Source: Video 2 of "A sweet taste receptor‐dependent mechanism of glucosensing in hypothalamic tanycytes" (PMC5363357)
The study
The authors image calcium in tanycytes, glia-like cells lining the third ventricle, in acute rodent hypothalamic slices, and test how these cells detect glucose and sweet-tasting compounds, often puffed locally from a pipette.

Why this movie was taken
It belongs to the experiments using a genetically encoded calcium sensor targeted to tanycytes. Male C57BL/6 mice (8-12 weeks) received an adenovirus in the lateral ventricle carrying GCaMP3 under the TSH receptor promoter; slices were cut about a week later. The paper describes tanycytes as having a cell body at the ventricle wall and a single process directed into the brain tissue. GCaMP3 brightens when calcium rises. Live imaging used a 60x water-immersion objective, 470 nm LED light and an EM-CCD camera. Single panel, shown in pseudocolour, apparently black/blue for low and green to red for higher signal (no colour key). 51 frames; frame interval and scale not given. Whether a stimulus was applied, and which, is not stated.

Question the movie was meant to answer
Does calcium signal change in tanycyte cell bodies and processes, and if so, where and when?

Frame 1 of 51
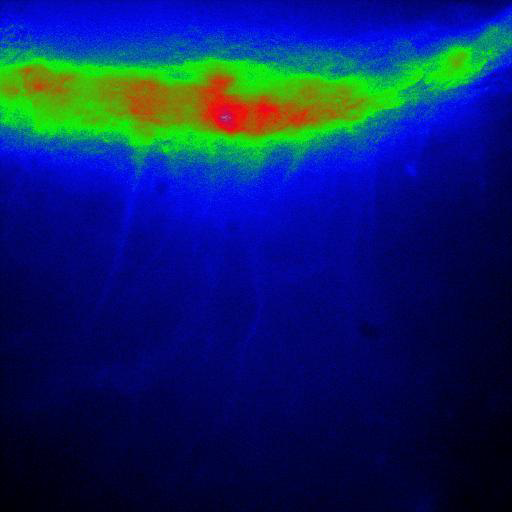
Tanycytes form the lining of the third ventricle here: their GCaMP3-expressing cell bodies pack into a continuous band along the wall, and single thin processes descend from it into the hypothalamic tissue. This layout puts one end of each cell against the cerebrospinal fluid and the other deep among neurons and blood vessels, so a tanycyte could sense ventricular nutrients and pass the information inward. In other work, glucose raises calcium in tanycytes in slices through ATP signalling, and cultured tanycytes need P2Y1 receptors for this response (PMC6476911). The experiment asks whether calcium changes in these cell bodies, and whether a change reaches the processes.

At the start, sensor signal is concentrated in the cell-body layer and peaks in a small cluster of cells midway along it. Beneath the layer, tapering stalks narrow into faint processes, a few of which can be followed well into the tissue. The cluster's general brightness may reflect stronger viral expression or overlapping cells. Its brightest cell is different: in the companion recording of the same field, which appears to run straight into this frame, that cell is dimmer for a long time and brightens only near the end, so it probably starts here with raised calcium. The processes probably look dim largely because they contain little sensor-filled cytoplasm, and out-of-focus light from the cell bodies blurs the band's edges. Apart from that one cell, this frame serves as a reference.

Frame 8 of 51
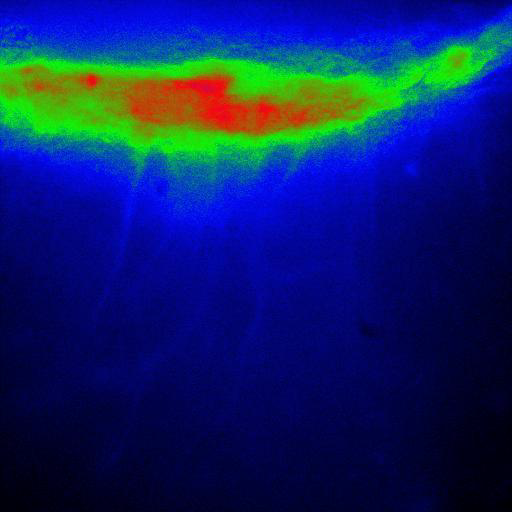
Individual tanycytes are changing calcium at different times. The brightest cell in the midline cluster peaks within the first few frames, then dims by frame 5 while its neighbours hold steady. A loss that fast and local cannot be falling expression or bleaching, so part of that cell's initial brightness was raised calcium, probably being pumped back into stores or out of the cell. Solitary rises like this also occur in the companion recording, without spreading along the wall.

Between frames 7 and 8, a second, abrupt rise becomes obvious: cell bodies beside the cluster brighten, most strongly on their ventricular side, and a small spot lights up separately further along the wall. Release from internal stores could produce such a jump, but the source is not shown. The gap between the two sites argues against simple cell-to-cell spread alone; a shared stimulus or independent spontaneous activity would also fit.

Signal also rises diffusely just beneath the active cells, perhaps in their proximal stalks, though scattered light could explain it. The clearest long process barely changes. A faint, very deep segment flickers in frames 6-8, beginning just before the wall rises. With no visible link to the wall it is probably an unrelated local event.

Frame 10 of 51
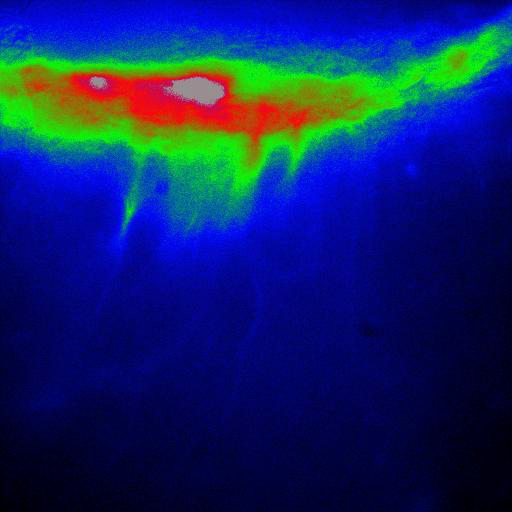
The calcium rise now reaches the tanycyte processes, having appeared first in cell bodies. By frame 9 the cells at both earlier sites exceed the display's upper limit, so their true peak is hidden. By frame 10 the cells between the two sites have also risen, which fits local recruitment, perhaps by released ATP or gap junctions, although a shared stimulus remains possible.

The long process starts to respond in frame 9, well below its body, and in frame 10 brightens sharply a little nearer the cell layer, while the stretch next to its body has hardly changed. Several other stalks light up between frames 9 and 10, two of them under cells beside the hottest cluster whose bodies change much less. Scattered light from the cell bodies cannot explain such discrete segments, so the earlier doubt about the stalks weakens. Passive diffusion from the body fits poorly too; calcium release or entry within the process is more likely.

Farther out, most process segments remain unchanged, but one patch deep in the tissue brightens faintly with no lit process leading to it.

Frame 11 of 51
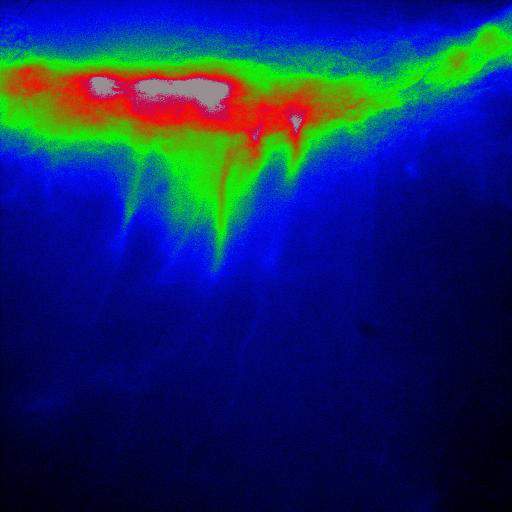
Calcium is now rising in more tanycytes while easing in part of one process, so cell bodies and processes are not on a shared time course. Beneath the hottest cluster, a process that was indistinct in frame 10 lights up as a continuous strand from the cell layer into the tissue. It does so within one frame, too quickly here to tell which way the signal travelled. The haze around it is probably out-of-focus processes plus scattered light.

The segment of the long process that flared partway along has dimmed by roughly a fifth, although cell bodies above it stay high and the stretch nearer the body has not fallen. A merely thicker segment would not fade, so this supports a local calcium rise that is already being cleared, though far from fully. In the two stalks on the other side of the cluster, signal now peaks at the neck, where body meets process.

Along the wall, saturation extends through the cells between the first two sites, consistent with local recruitment. Yet cells far along the upturned end of the wall, and others at the opposite end, also brighten across stretches that barely change, so a shared stimulus or independent activity remains possible.

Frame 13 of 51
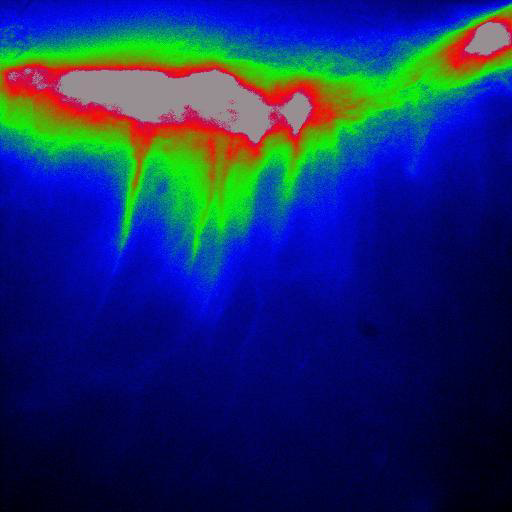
The calcium rise is now recruiting most of this tanycyte layer, and some cells appear to be activated from the process side. In the two cells beyond the hottest cluster, calcium rises first at the neck, then across the body, and one merges with the cluster by frame 13. That order suggests spread from process to body, although a shared trigger with different delays could also produce it.

The long process gives the clearest case of inward spread. Its rise sat partway along in frame 10; in frame 12 the stretch nearer the body lights up while the original segment is still dimming, and in frame 13 the neck follows. In frame 13 the dimmed segment also rises again and signal begins to extend farther out, so the process probably restarts store release or entry and carries it both ways. Cells along the wall above its neck were already bright, so the neck may also be fed from the body side. Beneath the cluster, a neighbouring process lights up while the earlier strand weakens at its far end, so processes fire in turn.

The cell on the upturned wall saturates and its neighbours brighten, but the intervening cell bodies lag. This looks like a second focus with local recruitment. A faint process in that gap also brightens.

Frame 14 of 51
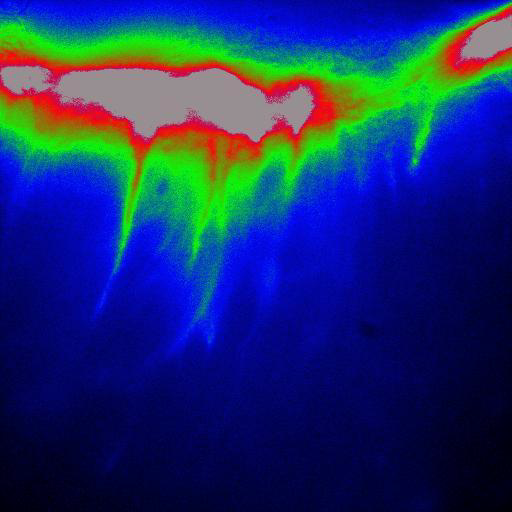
Calcium is now rising deeper in the tanycyte processes, carrying the response further from the ventricle. In the long process, the neck passes the display limit while the raised signal extends well beyond its frame 13 reach. Because its proximal part was already high, this fits outward spread, probably by renewed store release or entry along the process.

Beneath the hottest cluster, a deep strand brightens down to a fork while one of the proximal strands above it weakens slightly. A rise moving outward with clearance behind it would explain this, but so would overlapping processes firing in turn. The fork could be a branch or two processes diverging.

The faint process in the gap brightens abruptly, yet the cell bodies above it remain well below the display limit. This strengthens the case that a process can respond without a comparable rise in its body. Meanwhile, cells at the far end of the wall opposite the upturned focus saturate, and that focus enlarges, so recruitment along the layer continues.

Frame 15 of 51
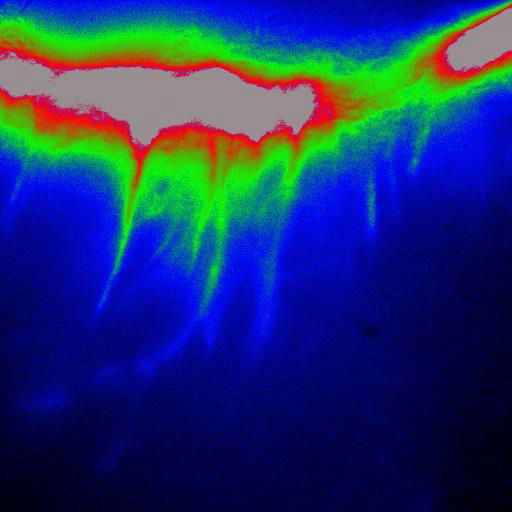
Calcium is now high along one long stretch of a tanycyte process and at separate deep sites beyond it, while a process in the gap loses part of its rise. Beneath the hottest cluster, the deep strand strengthens above the fork and the signal continues along one branch, toward faint patches deep in the tissue; the other branch changes little. The strand's growth extends the outward spread seen in frame 14, probably sustained by local release or entry, and it stays high behind, which weakens my suggestion of clearance behind a moving front. The outermost patch is less easily explained by that spread: it lights up at the same time as the nearer stretches, and it had flashed alone in frames 10-11, before the strand reached this depth. It probably rises independently, and may belong to another cell.

In the gap, the process that flared in frame 14 partly dims within one frame, while a neighbour lights up as an isolated segment well below the cell layer. Cell bodies there remain below the display limit, again favouring calcium rises that arise within processes. Elsewhere, the process under the cluster's end cell brightens deeper down, and the saturated cells at both ends of the wall spread further, consistent with continuing recruitment.

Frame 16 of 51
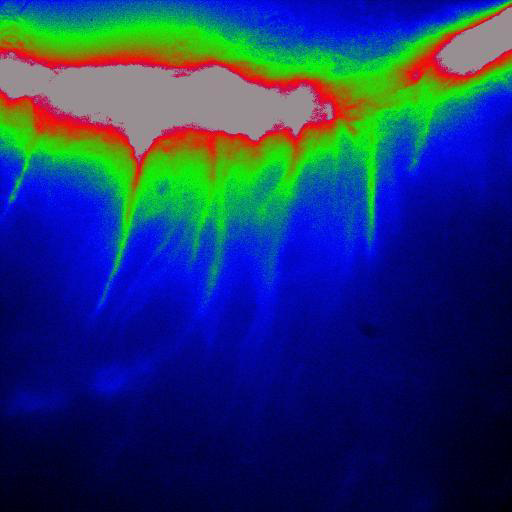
Calcium in one gap tanycyte now rises along the process toward its body: the isolated segment from frame 15 strengthens and becomes continuous up to the cell layer. The cell bodies above stay below the display limit, so the rise probably began in the process and spread inward through store release or entry, although delayed activation of the proximal part would look similar.

Beneath the hottest cluster, the opposite direction is favoured. The deep strand dims around the fork and along the lit branch while one patch farther out brightens. This revives the moving front with clearance behind it that I discounted at frame 15, provided the patch belongs to the same process. The process under the cluster's end cell also fades deep down while its neck strengthens.

Along the wall, a cell at the cluster's edge passes the display limit and the upturned focus extends toward it, so recruitment is narrowing the gap from both sides. A process at the opposite end also flares abruptly.

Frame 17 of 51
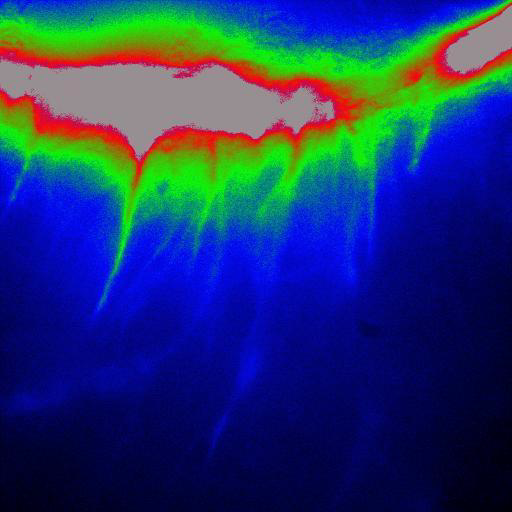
Calcium is now rising at a new deep site, apparently the far part of the process under the cluster's end cell. Its middle portion faded by frame 16, and now a swelling-like segment and a thin continuation light up well beyond it. This sequence fits an outward-moving rise with clearance behind it, although the faint link between the segments leaves another process possible.

The deep strand beneath the hottest cluster fits the same pattern: it dims sharply above its fork, and the nearer deep patch fades while the farther one persists. A faint line now joining them makes a single process more likely, though the farther patch was lit before the nearer one peaked. The long process, by contrast, stays high, so clearance is not uniform.

In the gap, the process lit in frame 16 weakens along its length as its neighbour brightens near the cell layer and at a separate deeper segment. The process flare at the opposite end also subsides. Cell bodies mostly stay saturated, and those in the gap next to the cluster keep rising, but the upturned focus recedes slightly, so recruitment into the gap now advances only from the cluster side.

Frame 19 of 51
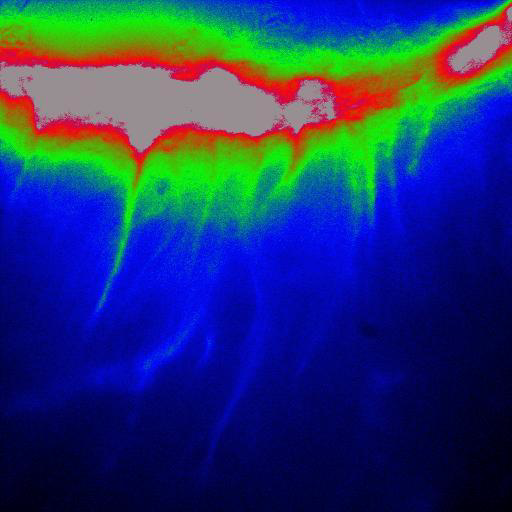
Calcium is now returning in deep tanycyte processes and rising in the gap's cell bodies while the earliest-recruited areas begin to recover. Beneath the hottest cluster, the strand that had dimmed by frame 17 relights around its bend, then brightens mainly on the side nearer the ventricle by frame 19. Under the end cell, the raised segment extends both inward and outward, then weakens as a faint line toward the cell layer becomes visible. My outward-moving front is therefore too simple: these processes probably restart calcium release or entry locally and spread it both ways, though overlapping processes could mimic this.

In the gap, cell bodies beside the cluster continue a climb under way since about frame 14, much the same time as the processes beneath them first flared, with cells farther from the cluster rising later. That graded order fits recruitment from the cluster at least as well as activation from processes, although glare from the bright cluster adds to the nearest signal. The processes stay bright near the layer but fade farther out. The end cell is uneven: its saturated area fragments while its ventricular side jumps in frame 19. The upturned focus shrinks, suggesting that clearance is starting to outpace calcium supply there.

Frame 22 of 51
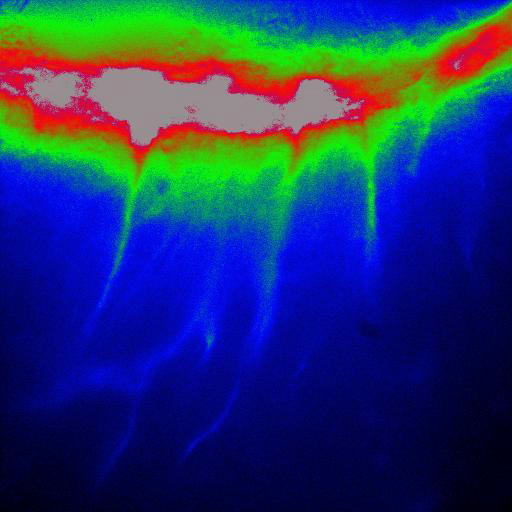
Tanycyte calcium is now re-firing toward the gap while other parts of the layer recover. The end cell, whose saturated area had fragmented, fills in by frame 21 and extends over the gap by frame 22, so I was wrong that clearance was winning there. Beneath it, a process segment brightens away from the neck in frame 21, then joins the body continuously. This supports renewed local release or entry spreading within the process; the deeper strand follows a different path from frame 19's, so it may be another cell's.

Beneath the cluster, the strand carries signal past its bend in frame 20 and a thin continuation lights up along its whole length to some of the deepest tissue in view, then fades through frame 22. It appears within one frame, so its direction is not resolved, but coming after the bend had relit it fits outward spread.

In the gap, processes fade by frame 20, then one flares in frame 22, reaching farther than before. A faint deep line precedes it, hinting at a process-side start, but the bodies above rise together with it, so recruitment is equally possible. By contrast, the upturned focus falls almost entirely below the display limit, the far end fragments and the long process dims: calcium removal now exceeds supply there.

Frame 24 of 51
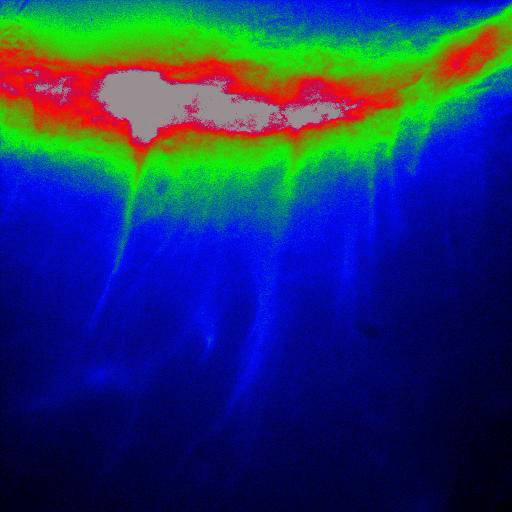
Calcium removal is now outpacing supply in most of the tanycyte layer, while brief rises still pass along individual processes. The end cell that re-fired falls back within two frames, losing saturation first on its ventricular side. Saturation at the far end of the wall shrinks to scattered remnants, and the main cluster begins to break up, but the neck of the long process stays above the display limit.

Beneath the end cell, the raised signal reaches the deep strand in frame 23. By frame 24 the middle of the process has dimmed, while a stretch farther out stays raised. This fits outward spread with clearance behind it, and the continuity makes it less likely that the deep strand belongs to another cell, as I suggested at frame 22.

In the gap, the flaring process shortens, then collapses by frame 24, just as a neighbouring stalk and a separate deeper segment brighten. Processes therefore still fire in turn, probably through local store release or entry. The forked process fades along its lit branch, leaving signal at the fork and in one deep patch.

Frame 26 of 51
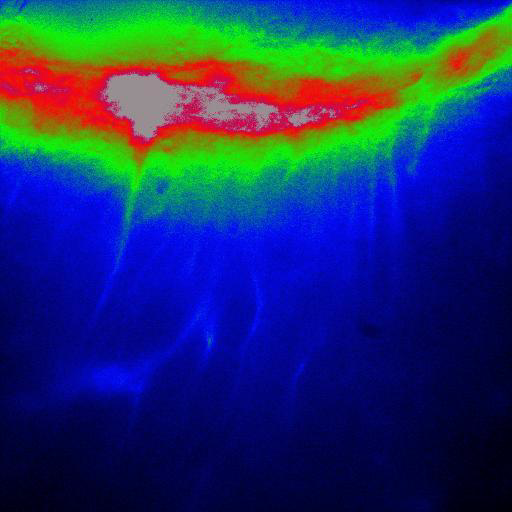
Calcium is falling rapidly in the end cell's process while another event builds deep beneath the hottest cluster. By frame 25 the end cell's neck and the broad strand below it have faded almost together, so removal now exceeds supply along the length seen. A thinner, sharper bent process remains where the strand was. It may be newly active or merely unmasked, but the overlap weakens my frame 24 argument that continuity implied one cell. A separate deep segment also appears.

In the forked process, the deep patch brightens in frame 25 with only a faint link. The signal then extends toward the ventricle, and the branch is continuous to the fork by frame 26. This favours inward spread from a distal site, probably by store release or entry, although delayed local activation would look similar.

In the gap, one stalk brightens, then its neighbour lengthens as the deeper segment fades. Cell-body saturation breaks up mainly by frame 26, but persists around the long process's neck.

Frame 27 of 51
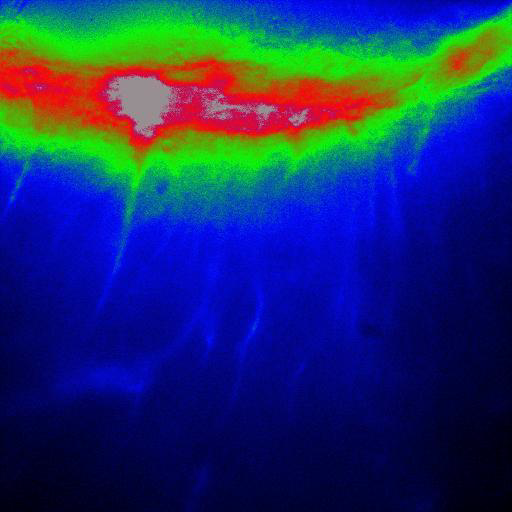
Calcium events are now moving in opposite directions along different tanycyte processes while the cell-body layer keeps recovering. In the bent process unmasked beneath the end cell, the part nearer the ventricle dims as the stretch past the bend brightens and lengthens outward. A separate faint segment also appears much deeper, roughly in line with it, though whether it belongs to the same cell is unclear. The shift within this sharp strand favours a newly active process over one merely unmasked. The forked process does the reverse: its deep patch and branch fade while the strand above the fork strengthens. This supports the inward spread suggested at frame 26, with clearance behind it.

The end cell's neck continues to fall and saturation in the bodies shrinks, so calcium removal still leads there. In the gap, the two lit stalks fade as a deeper segment appears beside them, and a process at the opposite end of the wall flares within one frame. Individual processes therefore remain excitable during the layer's decline.

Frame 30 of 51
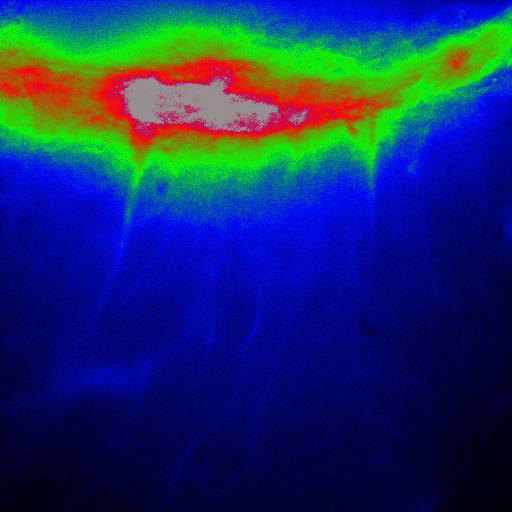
Calcium is surging again in the main tanycyte cell-body cluster, interrupting its recovery. Through frame 29 the saturated area above the long process's neck shrinks and that process dims from its far end. In frame 30, cell bodies from there toward the end cell pass the display limit together. No process beneath them brightens beforehand or at the same time, and the forked and bent processes are fading. This favours renewed store release or entry within the bodies, perhaps synchronised by ATP, gap junctions or a shared stimulus; a process-side trigger out of focus remains possible.

In the gap, one stalk lights up abruptly near the layer in frame 29. By frame 30 its signal reaches farther into the cell layer and faintly farther out, which fits spread both ways from the neck.

The end cell's neck rises briefly in frame 28, then clears, and the flare at the opposite end subsides. A faint line appears in frame 29 beside the bent process, on its gap side, and runs parallel to it. It does not lead to the deepest segment, which brightens on its own in frame 30, so I have no evidence that the bent process and that segment share a cell.

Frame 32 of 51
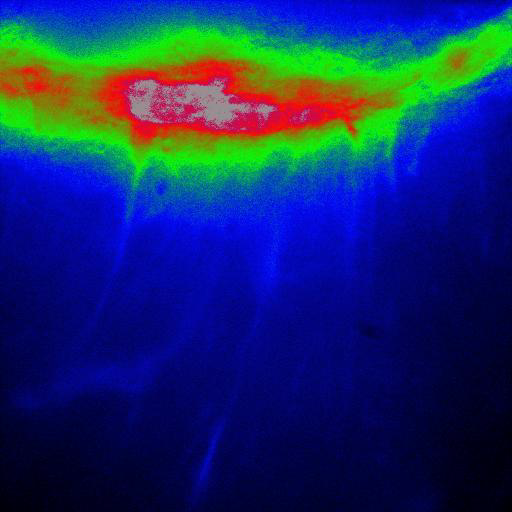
The renewed surge in the cluster's cell bodies is brief: saturation thins over both frames as calcium is cleared, and the long process dims with it. The processes are more active. Under the end cell, a broad segment nearer the ventricle brightens in frame 31 as the bent stretch fades. In frame 32 a sharp deep segment lights up, with at most a faint thread toward it. This could be fast outward spread or independent distal release or entry. The new segment lies beside the earlier deepest one, which fades by frame 31, so the two are probably different processes.

In the forked process, the branch brightens near the fork with the strand above in frame 31, then the raised signal reaches the branch's far end, favouring outward spread this time.

In the gap, the stalk lit in frame 29 shuts off within one frame while a neighbouring stalk and another cell's neck rise. The neighbour then lengthens outward. Such handover between cells again suggests separately triggered events, though nearby cells may share a signal.

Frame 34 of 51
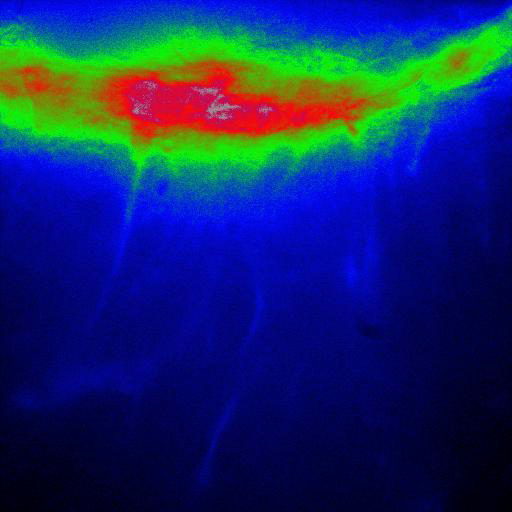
Calcium keeps falling in the main tanycyte cluster, with only scattered cell-body areas still above the display limit, while short events continue in the processes. The long process stays lit as the bodies above it dim, again showing separate time courses.

Beneath the end cell, the broad segment clears within one frame as the bend relights. Farther out, the deep segment brightens and extends toward the ventricle in frame 33, then dims by frame 34 as the bend becomes clearer. This inward extension weakens the fast outward spread I proposed at frame 32 and favours separate distal release or entry, although one event moving outward through the bend remains possible.

In the gap, the lengthened stalk fades and is lost by frame 34. A segment well below the cell layer flares in frame 33, then weakens as a neighbouring spot brightens. Neither has a matching rise in the bodies above, so local triggering is likely. The forked process fades above its fork first, with faint signal left at the branch's far end, fitting clearance behind the outward spread.

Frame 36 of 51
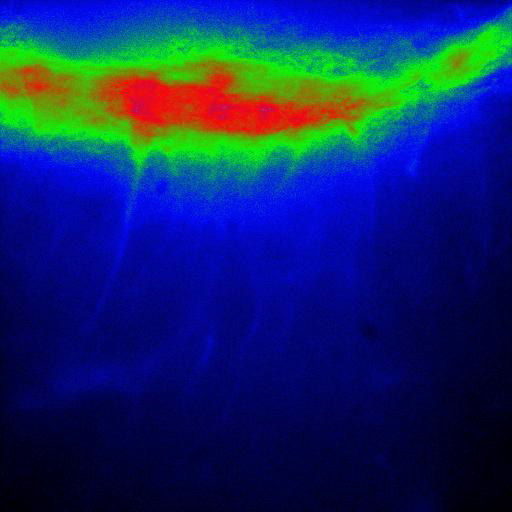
Calcium removal now dominates in the tanycyte cluster: almost all its cell bodies drop below the display limit, with most of the loss by frame 35 and only specks left by frame 36. The wall on either side barely dims, so bleaching is an unlikely explanation; calcium is probably being pumped back into stores or out of these cells. The long process stays lit, still clearing more slowly than the bodies above it.

Beneath the end cell, the deep segment and the bend fade together within one frame. I see no front leaving one for the other, which weakens the single outward-moving event I kept open at frame 34. Both segments in the gap also shut off over the two frames.

The processes are not silent, though. In frame 36 a short segment lights up between the bent and forked processes, with no visible link to the cell layer. This is probably another local release or entry event, though a link out of focus could be missed. In the forked process, only the branch's far end fades clearly.

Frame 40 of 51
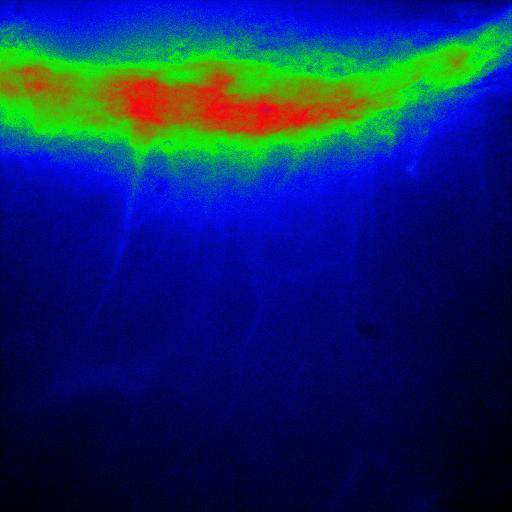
Calcium rises abruptly in the gap's cell bodies in frame 40, while the main tanycyte cluster keeps clearing. The gap layer brightens along its ventricular side and, within the same frame, a new neck appears on its tissue side, next to the fading neck at the cluster's gap-side edge. Two frames earlier, a thin process roughly beneath this neck flared well below the layer, then dimmed in frame 39. That order fits process-side triggering, but I see no signal travelling between them, so recruitment from neighbouring cells or an independent release event remains possible. The outermost upturned wall dims in frame 39, before the gap rises, and does not join it, which argues against a single shared stimulus driving this change.

In the cluster, the last specks above the display limit diminish slowly, and the neck at its gap-side edge falls steadily. The long process weakens but stays visible, as does the bent process. The short deep segment from frame 36 fades within one frame, and the forked process's far end dims gradually. Local process events are therefore still quickly cleared, whereas cell bodies recover over many frames.

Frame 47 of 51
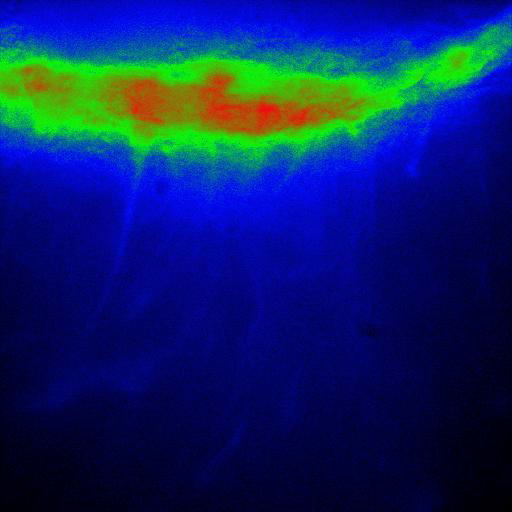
Calcium is being cleared quickly from the gap's tanycytes and more slowly from the main cluster, while small events continue deep in the tissue. The gap's rise mostly collapses in frame 41, and its new neck is gone by frame 43. This corrects my frame 40 contrast: cell bodies can also clear within a few frames, so the cluster's long decline probably reflects larger or sustained calcium supply. The cluster loses its last specks above the display limit by about frame 43 and keeps dimming, and the long process stays visible.

A thin process well below the gap flares in frame 42 and fades by frame 45, with no matching rise in the bodies above. A short segment beside the long process appears in frame 46, as the deep patch roughly in line with the forked process strengthens. By frame 47 a deep segment, roughly in line with the bent process and faintly lit in frame 43, is active again. With no visible front reaching it, local store release or entry is likely, though out-of-focus links are possible.

